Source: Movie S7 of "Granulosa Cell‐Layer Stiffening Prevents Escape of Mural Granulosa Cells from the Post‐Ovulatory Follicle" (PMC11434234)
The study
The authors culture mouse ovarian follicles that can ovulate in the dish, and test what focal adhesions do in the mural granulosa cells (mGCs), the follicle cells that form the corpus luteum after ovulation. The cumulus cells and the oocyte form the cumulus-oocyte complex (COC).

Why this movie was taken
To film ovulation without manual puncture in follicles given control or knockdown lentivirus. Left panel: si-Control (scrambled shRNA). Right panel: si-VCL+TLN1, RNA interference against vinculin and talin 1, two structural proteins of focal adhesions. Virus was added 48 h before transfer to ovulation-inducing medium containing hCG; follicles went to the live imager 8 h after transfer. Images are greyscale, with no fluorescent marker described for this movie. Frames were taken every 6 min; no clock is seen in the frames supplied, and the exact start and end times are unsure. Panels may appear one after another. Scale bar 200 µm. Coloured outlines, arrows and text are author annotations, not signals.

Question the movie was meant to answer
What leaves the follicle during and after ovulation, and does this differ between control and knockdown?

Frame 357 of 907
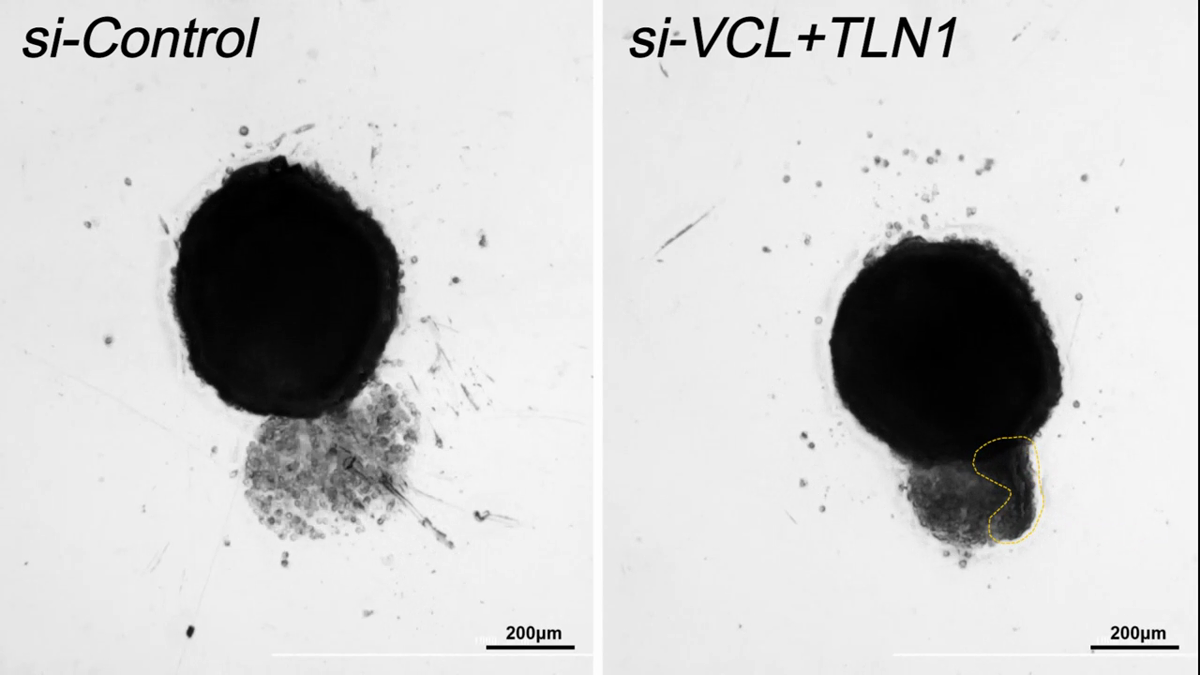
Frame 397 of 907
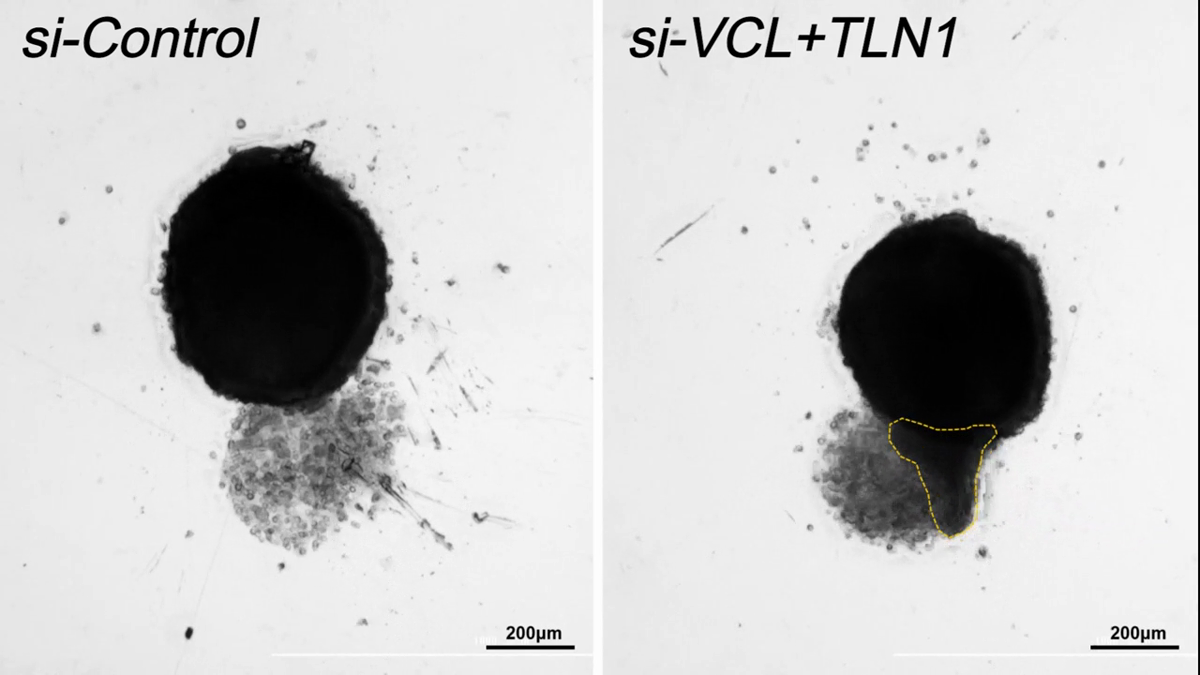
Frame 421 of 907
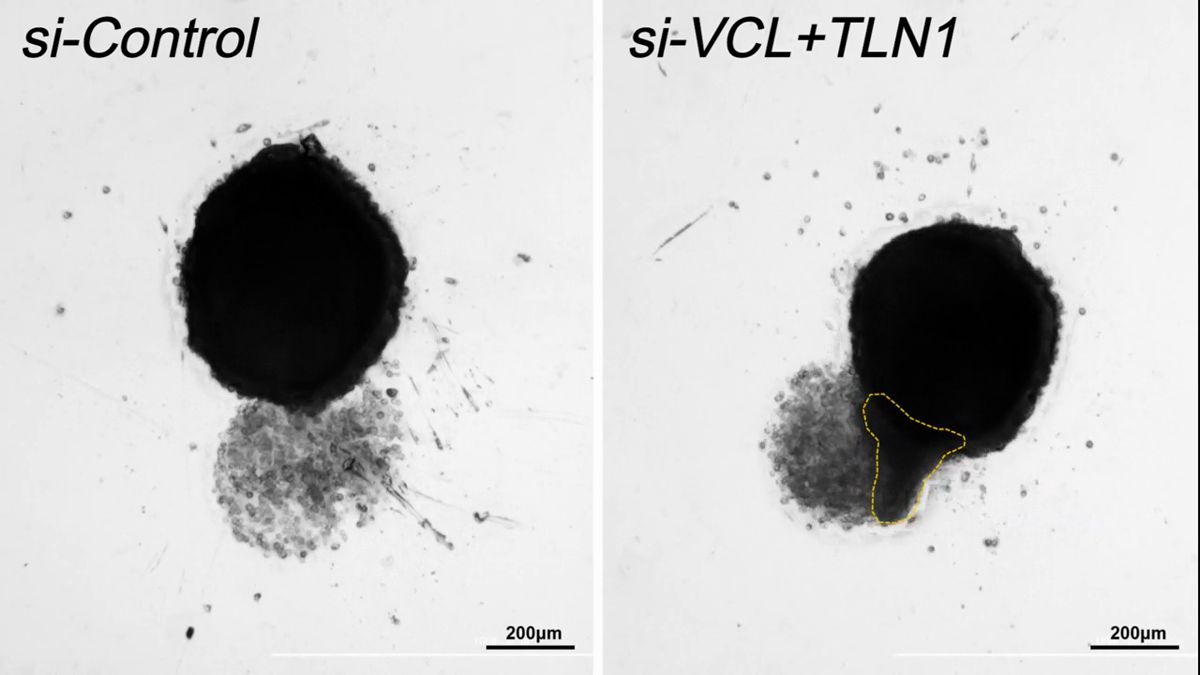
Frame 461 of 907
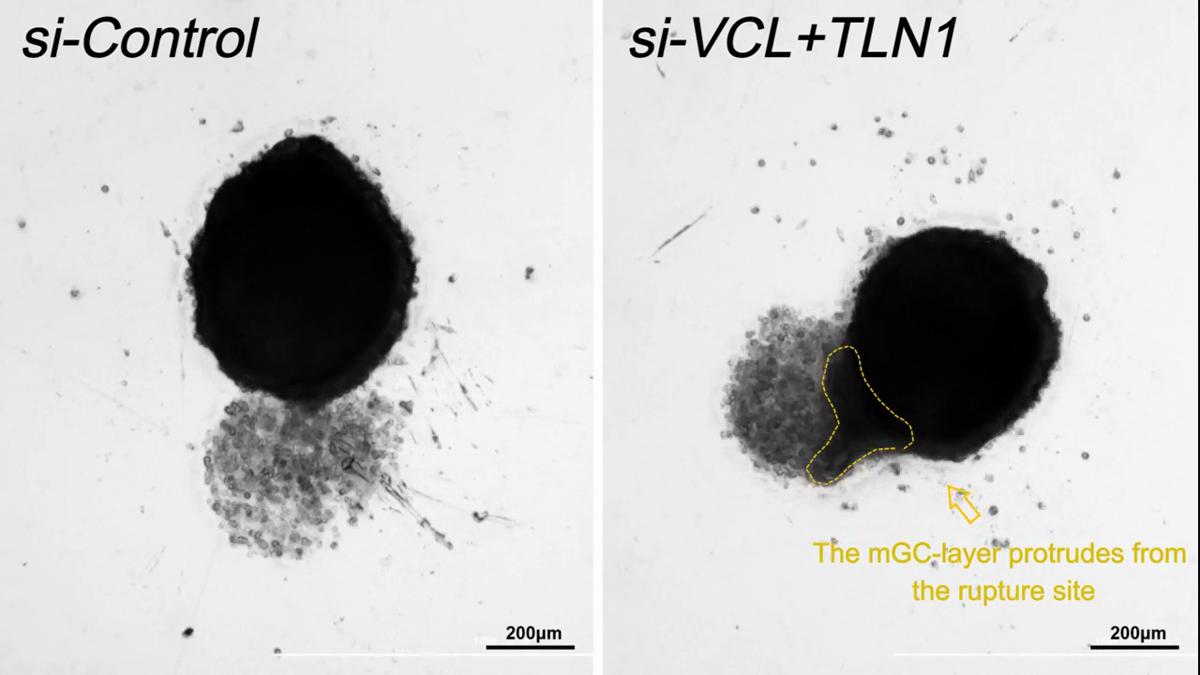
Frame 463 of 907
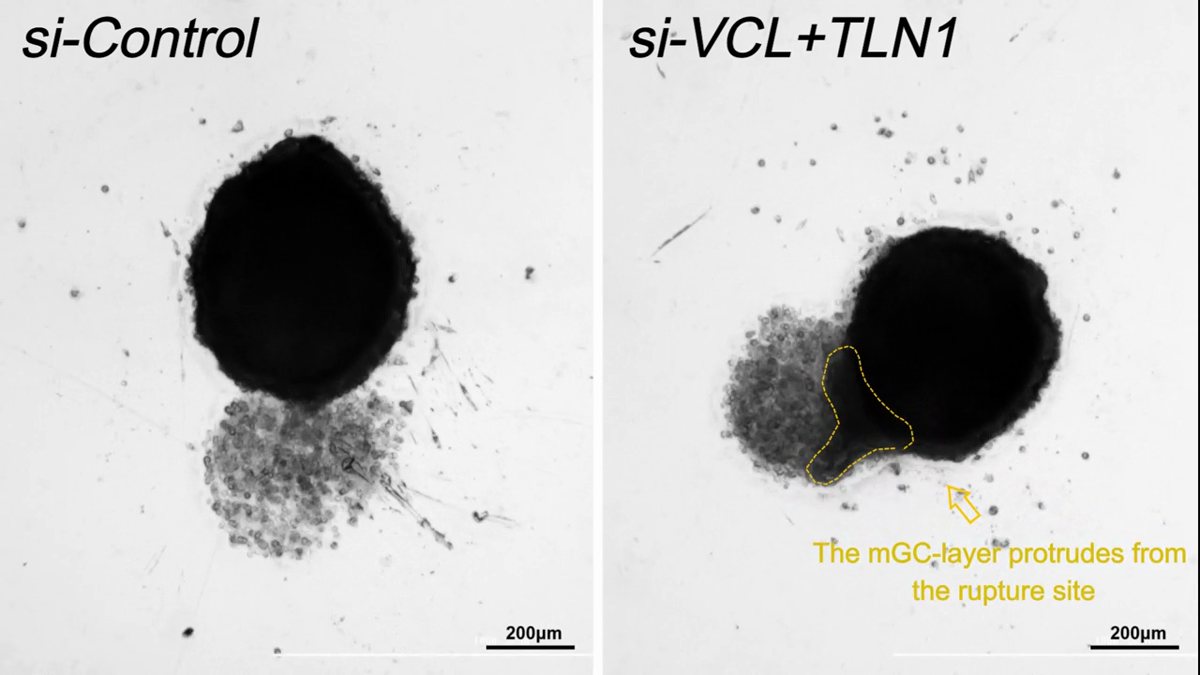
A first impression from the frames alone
Dense tissue leaves first as a joined sheet, then many single cells appear. Seen: the knockdown COC comes out with a dark, continuous band still joined to the follicle interior (290-463). From about 672, and strongly by 748-901, separate small cells fill the space beside the second dense patch. The control shows no comparable sheet or cell cloud. Identifying both as mGCs rests on the authors' labels. Inference: loss of matrix grip may release mGCs that still hold one another, with cell-cell contacts failing later. Two modes of loss in this order would say more than 'mGCs leak' does. Only one follicle per condition is shown, and knockdown is not measured here.

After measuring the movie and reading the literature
Follicle lining leaks as sheet, then cells
In the one filmed follicle with two matrix-anchoring proteins knocked down, a joined piece of the lining came out with the egg mass and a cloud of single cells followed, an order the source paper already describes; the control follicle appears to have been shown for too short a time to say whether it would shed cells too.

Normally the cumulus mass and egg leave at ovulation while mural granulosa cells stay to build the corpus luteum. The first reader saw the lining leave in two forms after talin 1 and vinculin knockdown: a joined sheet, then single cells. What cannot be tested comes first: the movie has no junction, lineage or force marker, and only one knockdown follicle is filmed through ovulation, so the cause of the order stays open.

The order itself is there, in 1 of 1 knockdown follicle. A dark band appears beside the emerging COC at frames 281-289, is continuous with the follicle and stays attached. A second dense patch follows at 465-469, with a few loose cells beside it at once. In the region later outlined in red, spot density is 2.0-3.8 per 1000 pixels up to 463, 4.5-4.8 at 651-671 and 6.3-8.4 from 687; darkened pixels go from 2-7% to 53%. The rise is graded. Clefts beside the control COC show no such rise, although a cruder count of loose spots rose in both panels.

The control has a limit. From frame 171 to 771 it shows 64-65 image changes and the knockdown 102-106, whichever threshold is used. If each is one 6-minute step, the control ends at the knockdown's age at frame 573, before the cloud. The absent sheet is a fair comparison; the absent cloud is not. Fig 4C helps, with clumps and free cells in 4 of 4 displayed knockdown follicles and 0 of 4 controls, but without times.

The source paper already reports this: the layer protrudes during COC expulsion and free cells flow out after it, identified by Lhcgr. That signal is positive but modest, about 1 against about 15 in purified mural cells and near zero in cumulus and control samples.

The added idea, matrix grip failing first and cell-cell contacts later, is not the simplest account. Knockdown layers already fall apart on shaking at H6. A soft layer squeezed out with the COC, then shedding from its exposed surface, needs one defect, but this too is inferred: no cell was followed from sheet to cloud, and the sheet's hours of cohesion fit either view. Knockdown follicles in 3 of 3 puncture movies release more than controls, under needle pressure, so they do not test the order. Granulosa N-cadherin loss gives detached cells elsewhere, so a cell-cell step remains possible.

It is a correct reading of a published result. What remains new is a technical note on unequal panel timing.

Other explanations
(a) First reader: matrix grip fails first, cell-cell contacts fail later as a separate event, about 15%. For: order in 1 of 1 follicle, sheet cohesive for hours. Against: Fig 3D weak cohesion already at H6; loose cells at 465-573 overlap with sheet growth. Untested: no junction marker; N-cadherin is not in the part of Fig 2F I viewed, whose tight-junction and desmosome mRNAs are low.
(b) Many single cells are cumulus, theca or dying rupture-side cells, about 15%. For: region adjoins a loosening COC; loose cells surround both follicles before rupture; in another ex vivo model the ruptured side shows cell death 48 h after ovulation (PMC11500180); Lhcgr in released cells is about 1 against about 15 in purified mGCs (Fig 4C, n = 4 samples), from low Lhcgr after hCG or a mixed sample. Against: Lhcgr near 0 in cumulus and si-Control samples; the cells lie by the dense patch.
(c) Time after rupture, not knockdown, makes the cloud, about 10%. For: control shown for 64-65 against 102-106 changes. Against: 4 of 4 untimed control stills lack it, and si-Control Lhcgr is near 0.

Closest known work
Nearest: PMC11434234 (source, opened): same observation, same order, same identity claim. Left as new: only the unequal panel timing and the graded onset, both technical.
PMC11567896 (opened, passages): live ovulation of normal mouse follicles; fluid, then cumulus cells, then egg leave; no mural sheet or later mural cloud in the passages read.
PMC12306970 (opened, passages): granulosa N-cadherin loss gives regions of detached cells and fewer ovulations; no filmed exit, no talin or vinculin loss.
PMC11500180 (opened, passages): ruptured side of ex vivo mouse follicle stays in small pieces and shows cell death.
Search results only, not opened: PMC7755606, PMC10867398, PMC6935177.

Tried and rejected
First segmentation script returned nothing. Whole-panel spot counts near tissue rose in both panels; judged unspecific because of surface debris, and replaced by fixed cleft regions, though that region was chosen from the authors' final outline and its usable area changes as the follicle moves. Spot counts undercount touching cells, so dark-pixel share was added. Step counts were repeated with masked annotations, merged neighbours and five thresholds, because the first estimate was slightly inflated. Puncture movies were rejected as replicates of the order.

